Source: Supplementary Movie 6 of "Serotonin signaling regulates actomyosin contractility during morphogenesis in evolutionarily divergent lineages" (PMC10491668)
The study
The authors change the levels of serotonin receptors, or of the enzyme that makes serotonin, in Drosophila embryos and film the ectoderm during germ-band extension, when the tissue narrows along the dorsal-ventral axis and lengthens along the anterior-posterior axis. They also study chick embryos.

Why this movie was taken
It combines extra receptor with loss of the ligand-making enzyme. Rows: top, control; middle, 5HT2A++ (serotonin receptor 5HT2A overexpressed); bottom, Trh-/- 5HT2A++ (same overexpression in embryos lacking working tryptophan hydroxylase, the rate-limiting enzyme for serotonin synthesis). Left column: sqh::mCherry, the regulatory light chain of Myosin II. Right column: Ecad::GFP, E-cadherin, marking cell-cell junctions. Both are shown in grey. Live 100X spinning disk imaging; each frame is a maximum projection of 10 apical planes 0.5 µm apart, every 15 s. The printed clock runs from -05:00 to 20:00 (min:sec); what time zero marks is not stated for this movie. Body axes are not labelled. Scale bar 10 µm.

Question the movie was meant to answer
How do the level and distribution of Myosin II over time compare among the three genotypes?

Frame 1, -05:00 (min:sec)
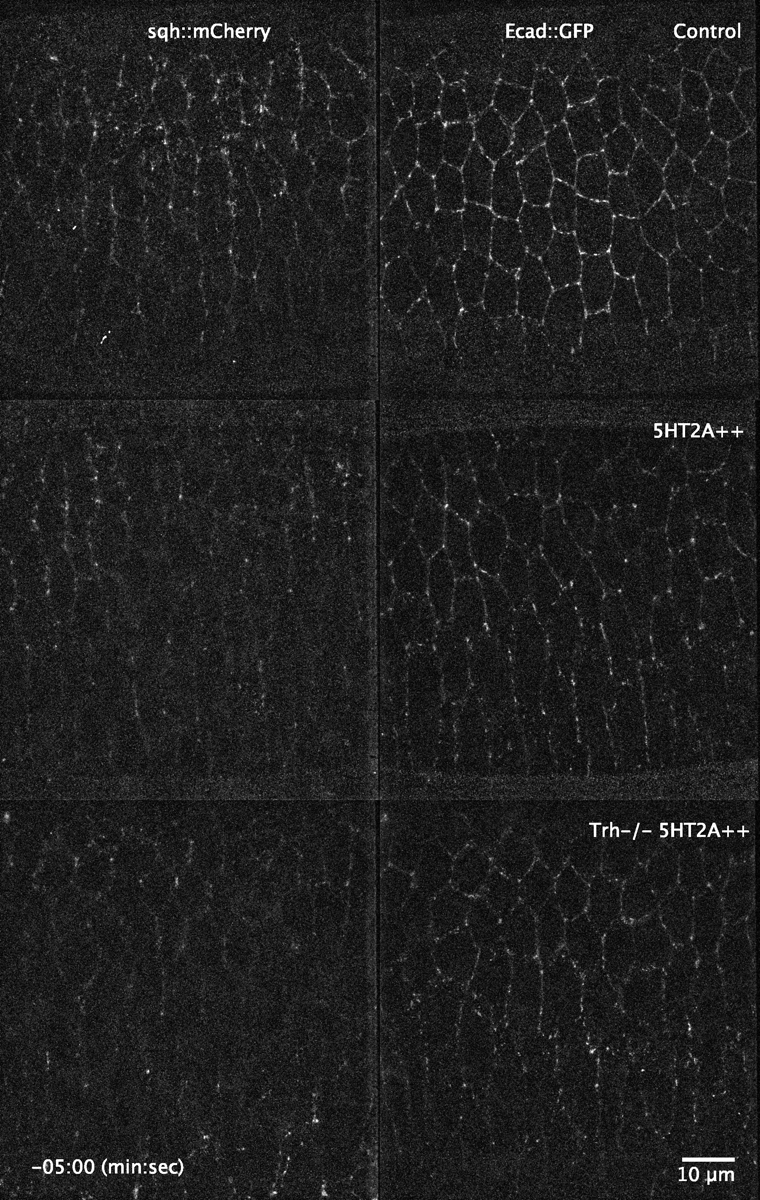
The ectoderm is an epithelial sheet whose cells are held together by E-cadherin junctions and pulled by actomyosin. In germ-band extension, Rho1 and Rho kinase activate Myosin II through its light chain, both in pulsing medial-apical networks and on junctions between anterior-posterior neighbours. Those junctions shrink, cells exchange neighbours, and the tissue narrows and lengthens. GPCR signaling feeds this pathway, and 5HT2A is a serotonin-activated GPCR. If extra receptor raises Myosin II by binding serotonin, removing Trh should blunt the effect; if the receptor acts without ligand, the excess should persist.

All three tissues look early, with low Myosin II. The control is the most organised: E-cadherin outlines a closed polygonal mesh, and Myosin II already favours junctions along one axis, with some apical speckles. These are probably the anterior-posterior interfaces, although the axes are unlabelled. In 5HT2A++, Myosin II is faint and patchy on similarly oriented junctions, and many cells are elongated along that axis, perhaps stretched by mesoderm invagination. Trh-/- 5HT2A++ has the sparsest junctional Myosin II. So overexpression has produced no visible excess yet. E-cadherin is also dimmer in both lower embryos, so stage or imaging depth may explain part of the difference.

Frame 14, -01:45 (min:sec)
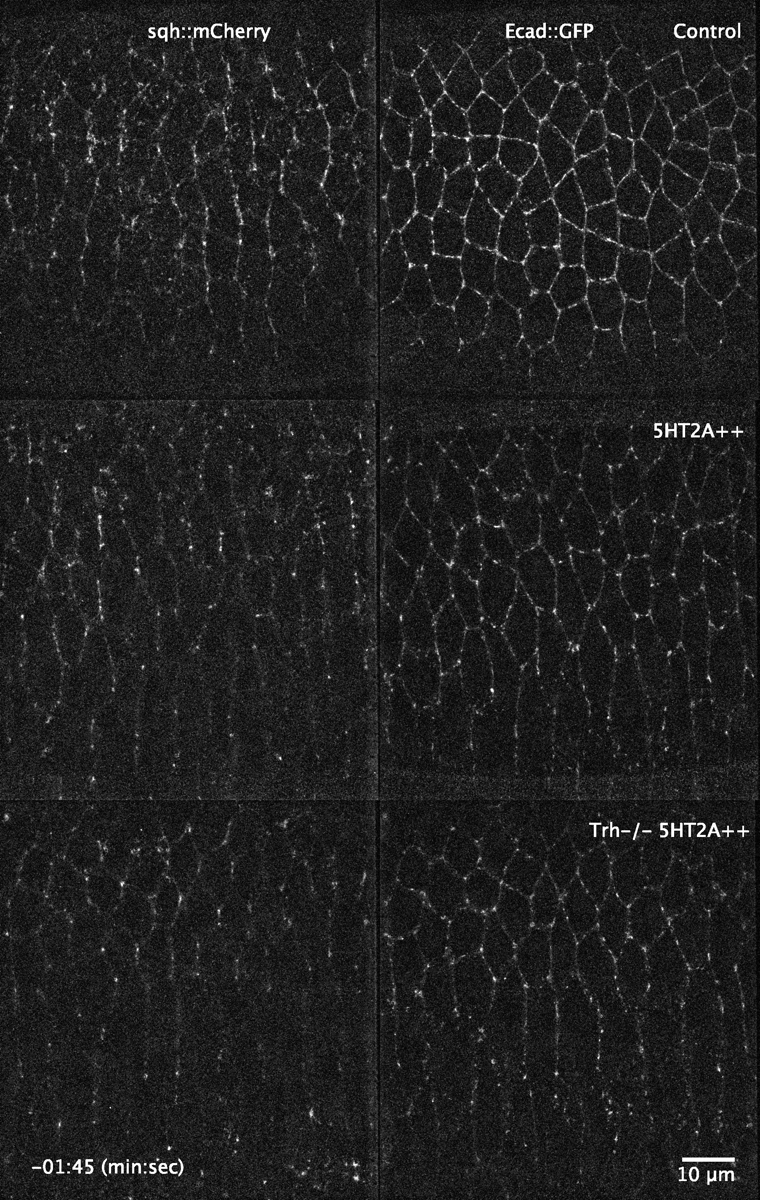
Myosin II is now being recruited in all three ectoderms, mostly onto the same set of junctions, but only the control tissue is already converging. Its sheet narrows along the favoured junctions by about 4% per minute and lengthens across them by 2 to 3%, as expected if these are the anterior-posterior interfaces. Its Myosin II gathers into brighter, chained cables, about twice as strong on these junctions as on cross-junctions where E-cadherin is strong, so polarity reflects local motor recruitment, probably by Rho1 and Rho kinase, rather than junction abundance.

5HT2A++ first stretches along the same axis, then switches to narrowing at about -03:00 as Myosin II rises to distinct junctional lines and some apical clusters. Trh-/- 5HT2A++ stretches by about 5 to 7% per minute throughout and gains least Myosin II. In other embryos the invaginating mesoderm stretches the ectoderm dorsoventrally until several minutes into extension [PMC11081494], so both lower embryos are probably younger here than the control, Trh-/- 5HT2A++ most of all. The order of Myosin II levels therefore cannot yet be credited to serotonin. I see no completed neighbour exchange.

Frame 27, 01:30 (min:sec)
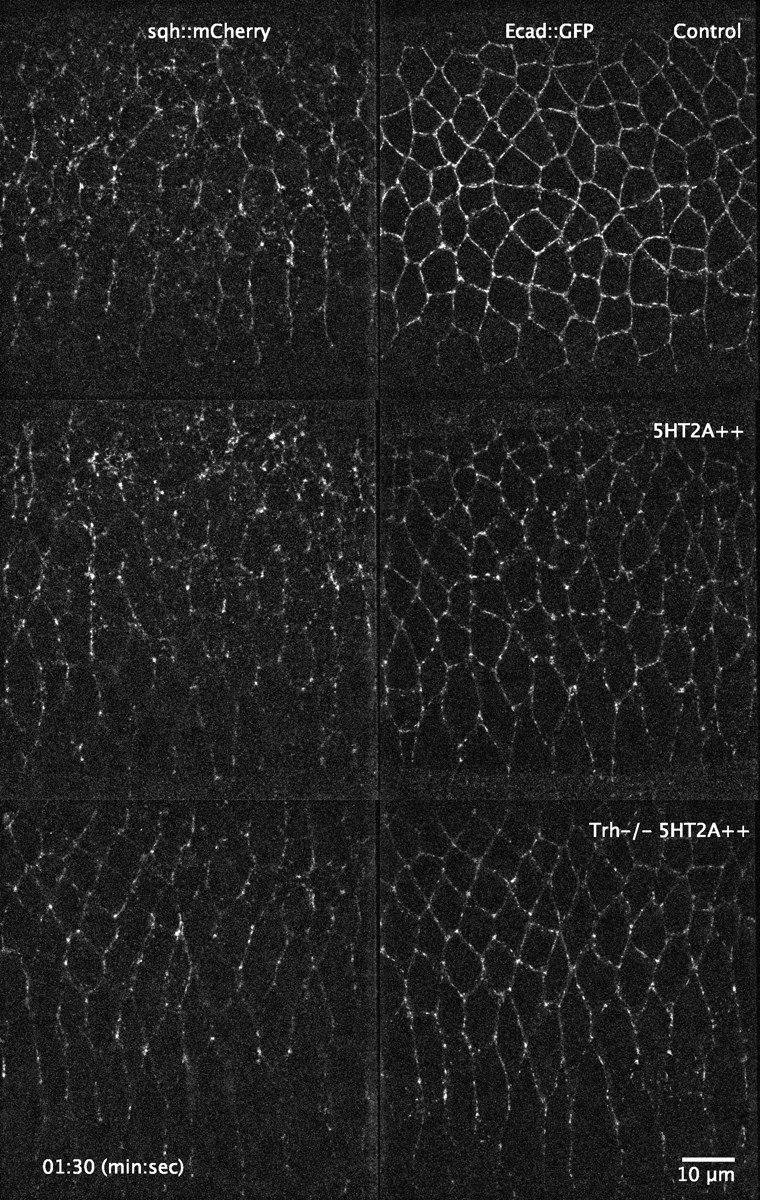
Extra receptor is beginning to produce a distinct Myosin II pattern. In 5HT2A++, the motor coalesces into bright apical clusters, strongest toward one edge of the imaged tissue, alongside a persistent junctional cable. Individual foci flare and fade within about a minute, as expected for pulsed medial-apical contraction, which may reflect stronger Rho1 activation. The brightest clusters locally rival the control's, though averaged over all apices its medial Myosin II does not exceed the control's. This sheet now narrows and lengthens steadily, its elongated cells become more compact, and several groups of four cells approach a shared vertex.

Trh-/- 5HT2A++ gains Myosin II mainly as moderate lines and spots on the favoured junctions, with few apical clusters. Its tissue is still being stretched along those junctions until about 01:00 and its cells grow more elongated, so it lags 5HT2A++ by several minutes and the comparison is not yet like with like.

The control extends fastest, by 3 to 6% per minute. It spreads Myosin II into a finer apical meshwork, its cables look more broken, and its cross-junctions gain motor.

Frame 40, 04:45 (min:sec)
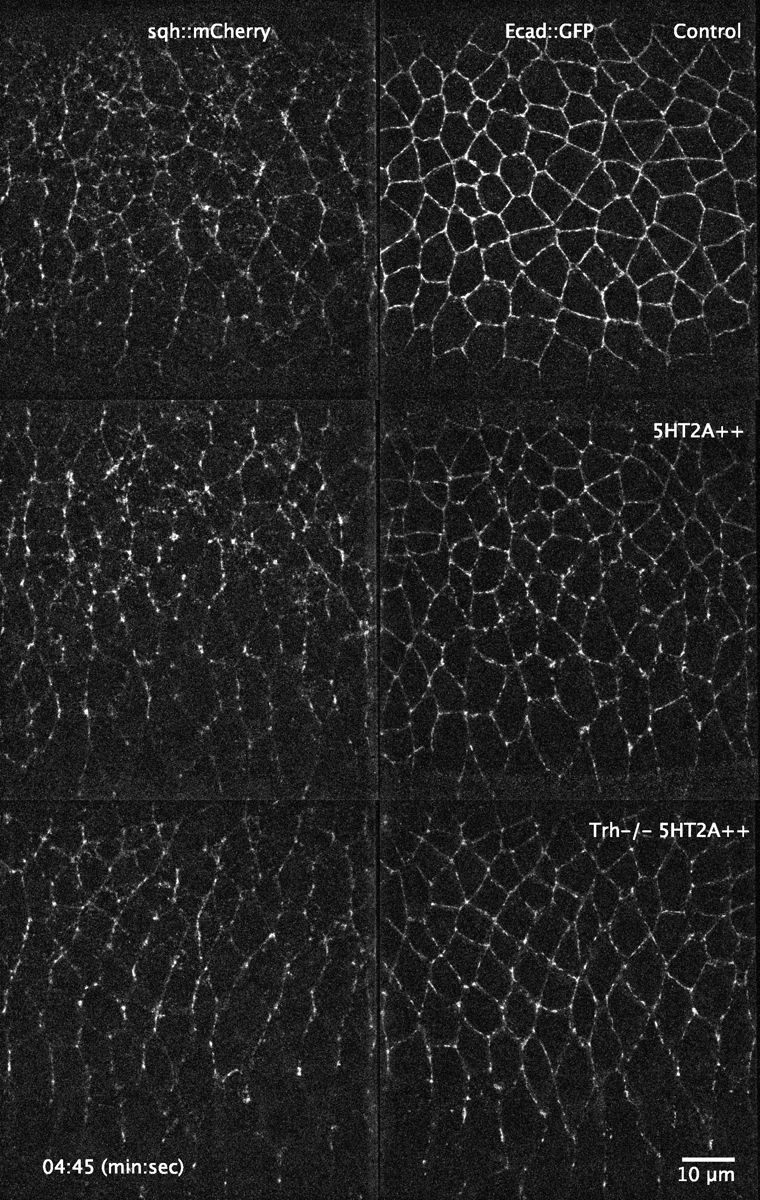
Neighbour exchange is now completing in the 5HT2A++ ectoderm. Between about 02:00 and 03:15 at least three junctions along the favoured axis shrink to a point, and the cells above and below make new contact across the gap, so polarised Myosin II is being turned into tissue extension. By 04:45 its junctional Myosin II on this axis overtakes the control's by about a fifth, while coarse apical clusters near one edge flare and disperse. Averaged over all apices, however, its medial pool stays no larger than the control's, so the measurable excess is junctional.

Trh-/- 5HT2A++ switches from stretching to narrowing at about 01:30, roughly four to five minutes after 5HT2A++. Its Myosin II links into long, slightly tilted cables with largely empty apices, apart from a small cluster near 03:00, and many cells are still elongated. Its weaker Myosin II is expected in part from this earlier stage, so ligand dependence is suggested rather than shown.

In the control, one patch of cells shrinks apically while nearby cells broaden, and junctions between the small cells become very short. Cross-junctions keep gaining Myosin II, so its polarity weakens.

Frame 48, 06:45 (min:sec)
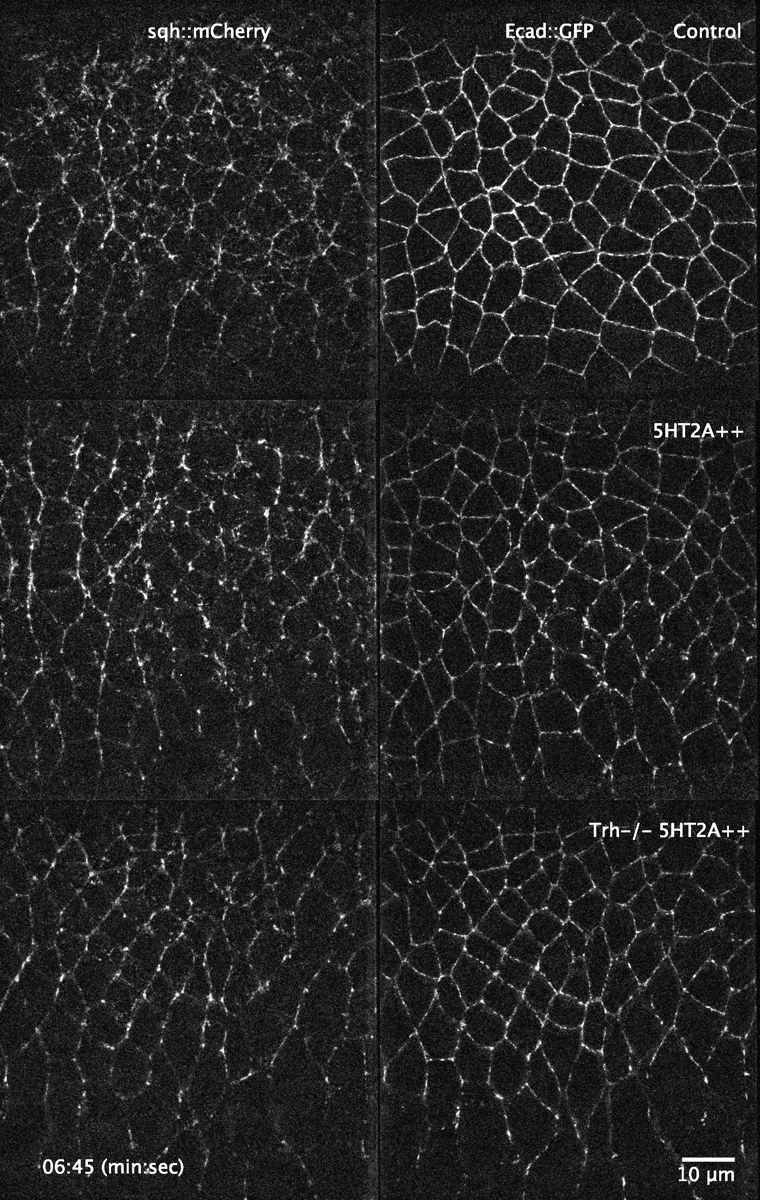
The excess Myosin II in 5HT2A++ is building on junctions. Its apical clusters flare in the first minute, then partly give way to thick, bright segments along the favoured junctions, whose Myosin II rises to about 40% above the control's. Smaller foci reach further across the tissue, but the apices still hold no more Myosin II overall than the control's fine meshwork. In other work on this ectoderm, medial pulses flow into and reinforce shrinking junctions; that could explain the shift, as could direct junctional Rho1 activation.

Trh-/- 5HT2A++ now narrows by about 4% and lengthens by about 4% per minute, and a complete neighbour exchange occurs near 04:45 as one favoured junction collapses and the cells at its ends meet. Intercalation therefore proceeds without Trh. Its cables break into shorter beaded segments as cells become more compact, one cell adds Myosin II along a cross-junction at its end, and only a brief, moderate apical flare appears near 06:15.

In the control, the small-celled patch moves with the flowing sheet. Nearby, one oblique junction probably shrinks away and is replaced near 05:00. Cross-junctions approach the favoured ones in Myosin II.

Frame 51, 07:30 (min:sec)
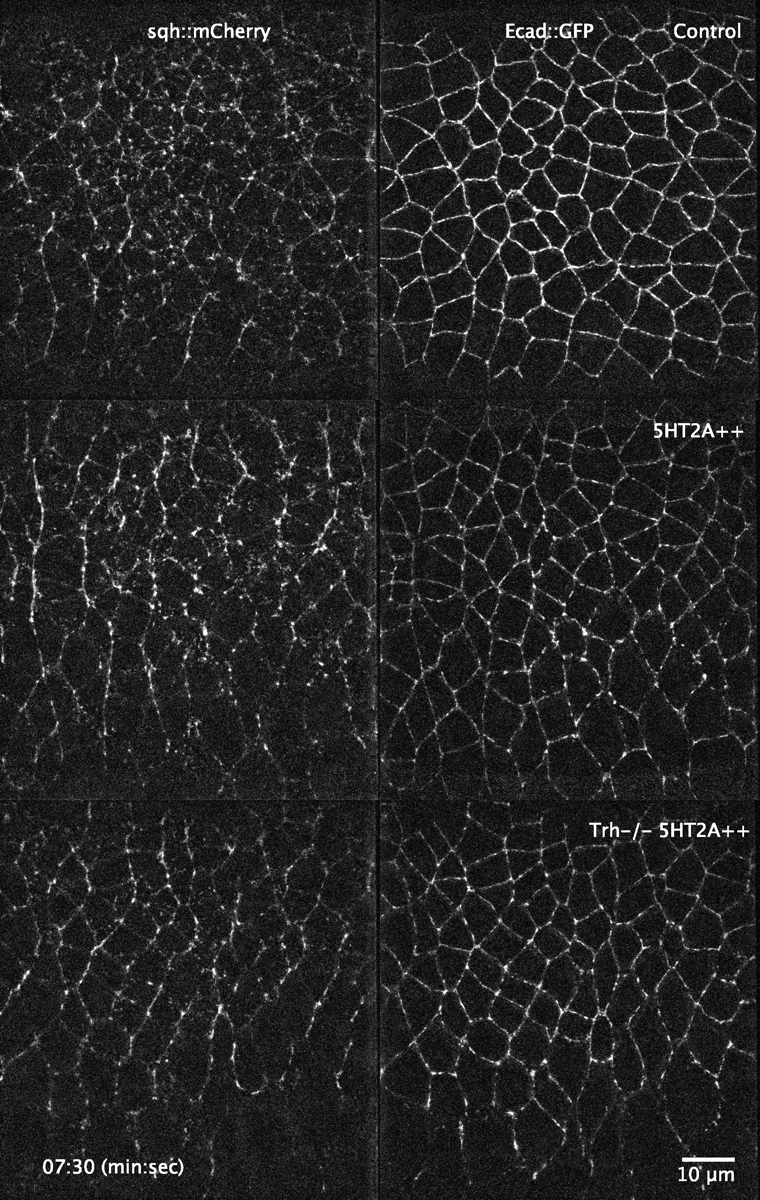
The 5HT2A++ ectoderm is consolidating its excess Myosin II into supracellular cables. The thick junctional segments join into several nearly parallel lines, the longest spanning a few cells, at right angles to the direction in which the sheet is lengthening; this supports reading them as anterior-posterior interfaces. In other embryos such cables form at parasegment boundaries and at two further stripe boundaries between them [PMC4915814], which could explain why only some junctions thicken. Apices between them retain scattered foci but no large flare. Extra receptor thus raises junctional contractility without erasing polarity.

The control moves the other way: its Myosin II disperses into fine apical speckles and its cables shorten and fade, until favoured and cross-junctions carry about equal Myosin II. Its sheet nevertheless keeps extending, so strong cables are not needed at every moment for extension.

Trh-/- 5HT2A++ keeps beaded junctional Myosin II and mostly empty apices. The cell that already had Myosin II along its end junction completes a continuous, curved outline there, so recruitment is not strictly polarised at that site. The gap to 5HT2A++ persists, with stage still a partial explanation.

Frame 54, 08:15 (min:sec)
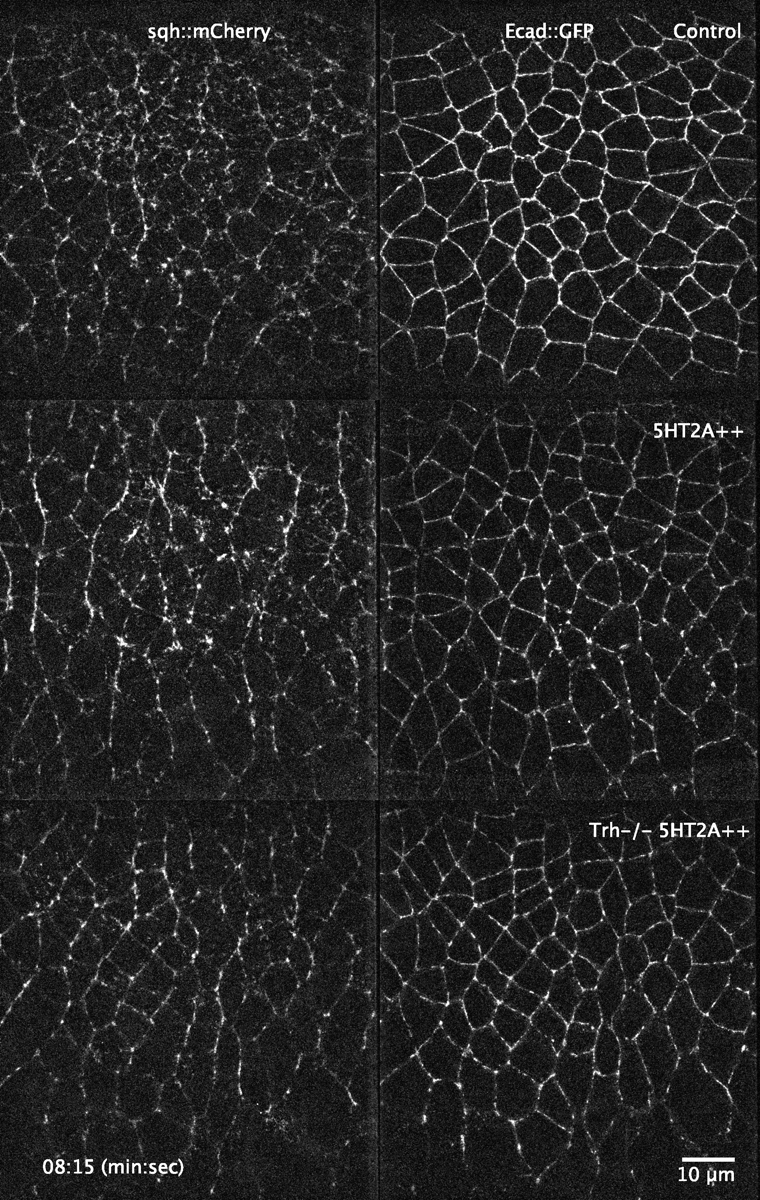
Junction exchange and both contractile pools now run side by side in 5HT2A++. Near 08:00 two cells lose their shared favoured junction and the cells at its ends begin to touch. Thick Myosin II cables persist along the presumed anterior-posterior interfaces while bright apical foci return between them over about half a minute. Some gather into a short band running across the cable direction near the cables' ends. The earlier drop in flares was therefore a lull between pulses. Persistent cables beside short-lived foci suggest that the junctional pool is more stable, probably held by sustained Rho1 activity.

The control's fine apical meshwork concentrates over one group of cells, where a single cable reforms, so its dispersal was also partly a fluctuation. Its small-celled patch keeps deforming.

In Trh-/- 5HT2A++, the curved Myosin II outline fades within the interval, so recruitment to that cell's end junction was reversible, although it had lasted about three minutes. Thin polarised lines link up again, some cross-junctions show weak Myosin II, and apices stay nearly empty.

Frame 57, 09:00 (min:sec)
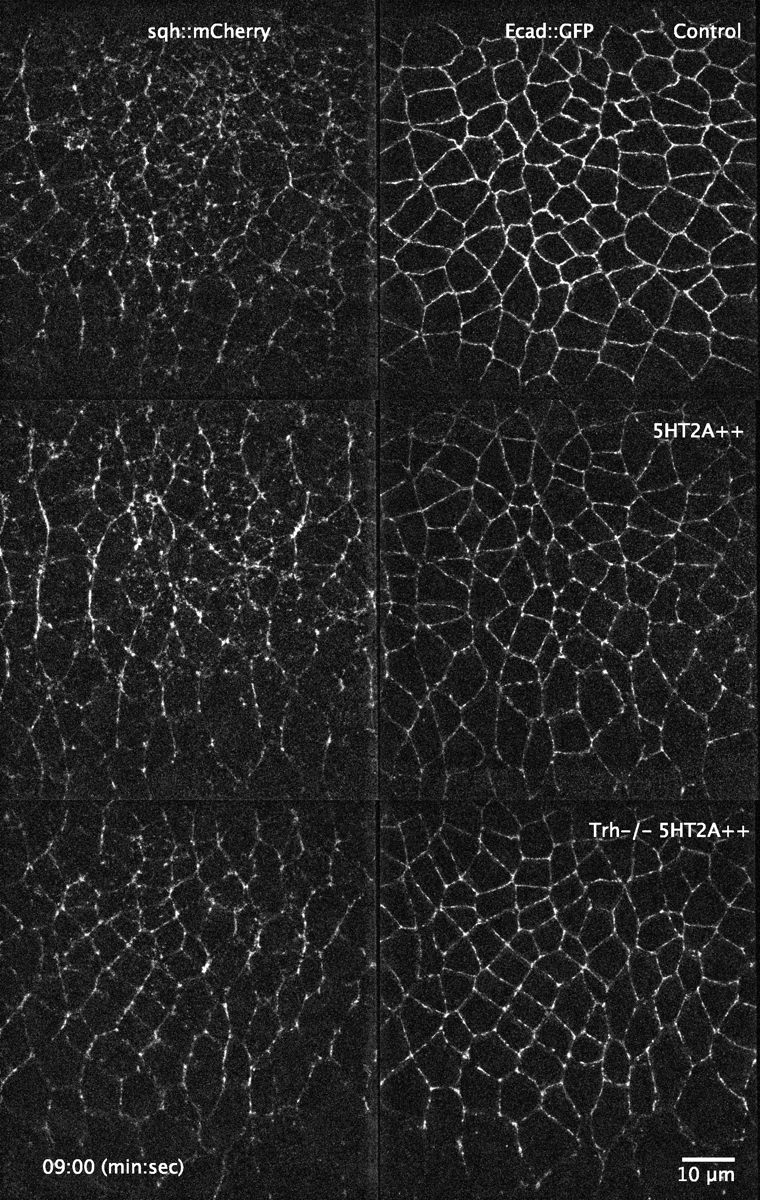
Pulsed contractility is moving between cells in 5HT2A++ while its junctional pool holds. The two long Myosin II cables on one side of the tissue persist throughout. The short cross-band near the cables' ends breaks up within about half a minute, and Myosin II gathers into a compact focus over another cell. Cables on the opposite side shorten to bright segments, so junctional stability varies locally, perhaps with Rho1 activity or neighbouring pulls.

The control's apical meshwork spreads from its concentrated patch, and a small cluster appears over a cell further away. Several E-cadherin junctions around its small cells become kinked, suggesting that apices shrink faster than junctions shorten or lose membrane.

In Trh-/- 5HT2A++, a complete neighbour exchange occurs between about 08:15 and 08:45: two cells part and the cells above and below join. Its polarised lines fragment and weak Myosin II outlines more cross-junctions, yet the sheet lengthens by about 4% per minute, as fast as 5HT2A++ did at its peak. One bright junctional focus and faint apical speckles appear, so the medial machinery is not absent, but strong apical clusters are missing.

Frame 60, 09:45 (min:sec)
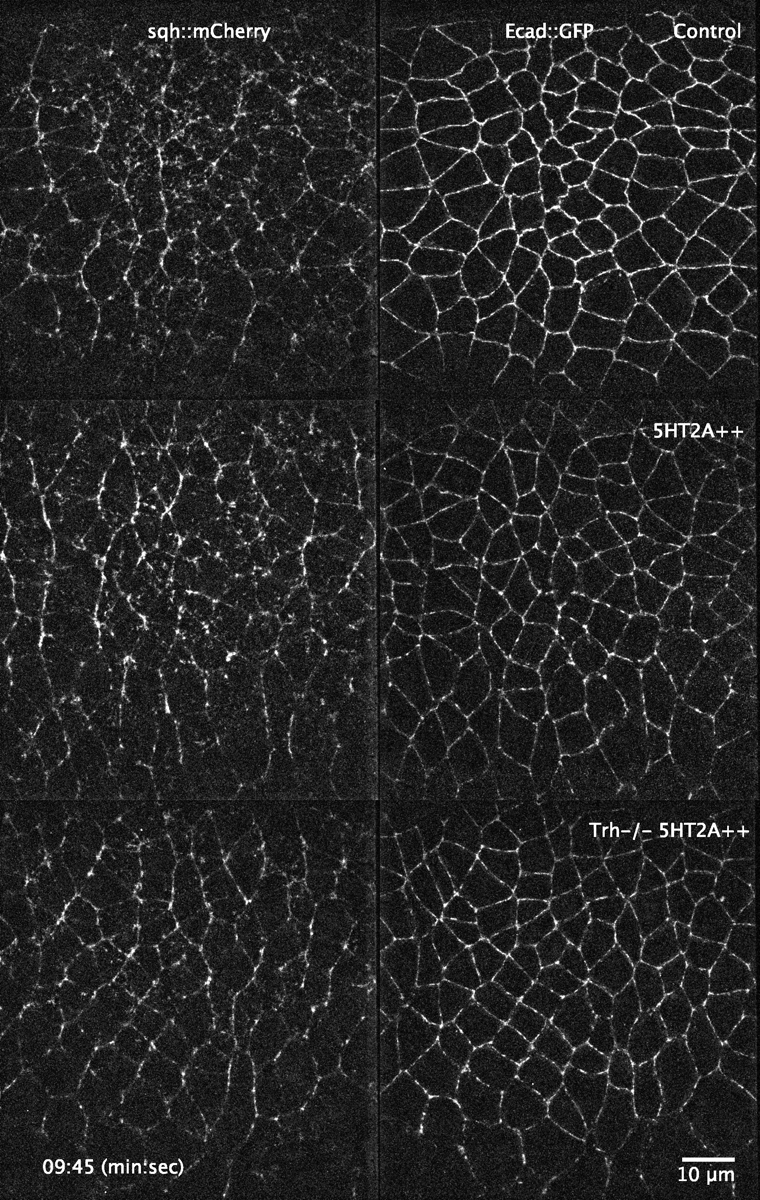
Junctional contractility in 5HT2A++ is spreading inward from the two long cables on one side. The compact apical focus seen earlier disperses within about 15 seconds into small foci over neighbouring cells, and thick Myosin II segments brighten on the favoured junctions between them. Meanwhile the older long cables become beaded. The junctional pool thus persists as a population while individual cables remodel, consistent with motor exchange or shifting load. Medial Myosin II may be feeding the new segments, but I cannot trace a flow into them.

The control's apical meshwork thins, and junctional lines strengthen, mostly on the favoured axis, so its polarity begins to recover from its low. Several E-cadherin junctions around its small cells remain kinked throughout, so this slack outlasts a single flicker.

In Trh-/- 5HT2A++, the bright junctional focus fades and thin polarised lines reconnect, while another group of four cells closes onto a shared vertex near 09:30. Faint apical speckles persist without strong clusters. Polarised recruitment is therefore renewed, and intercalation goes on, without the medial pulses seen in the other two embryos.

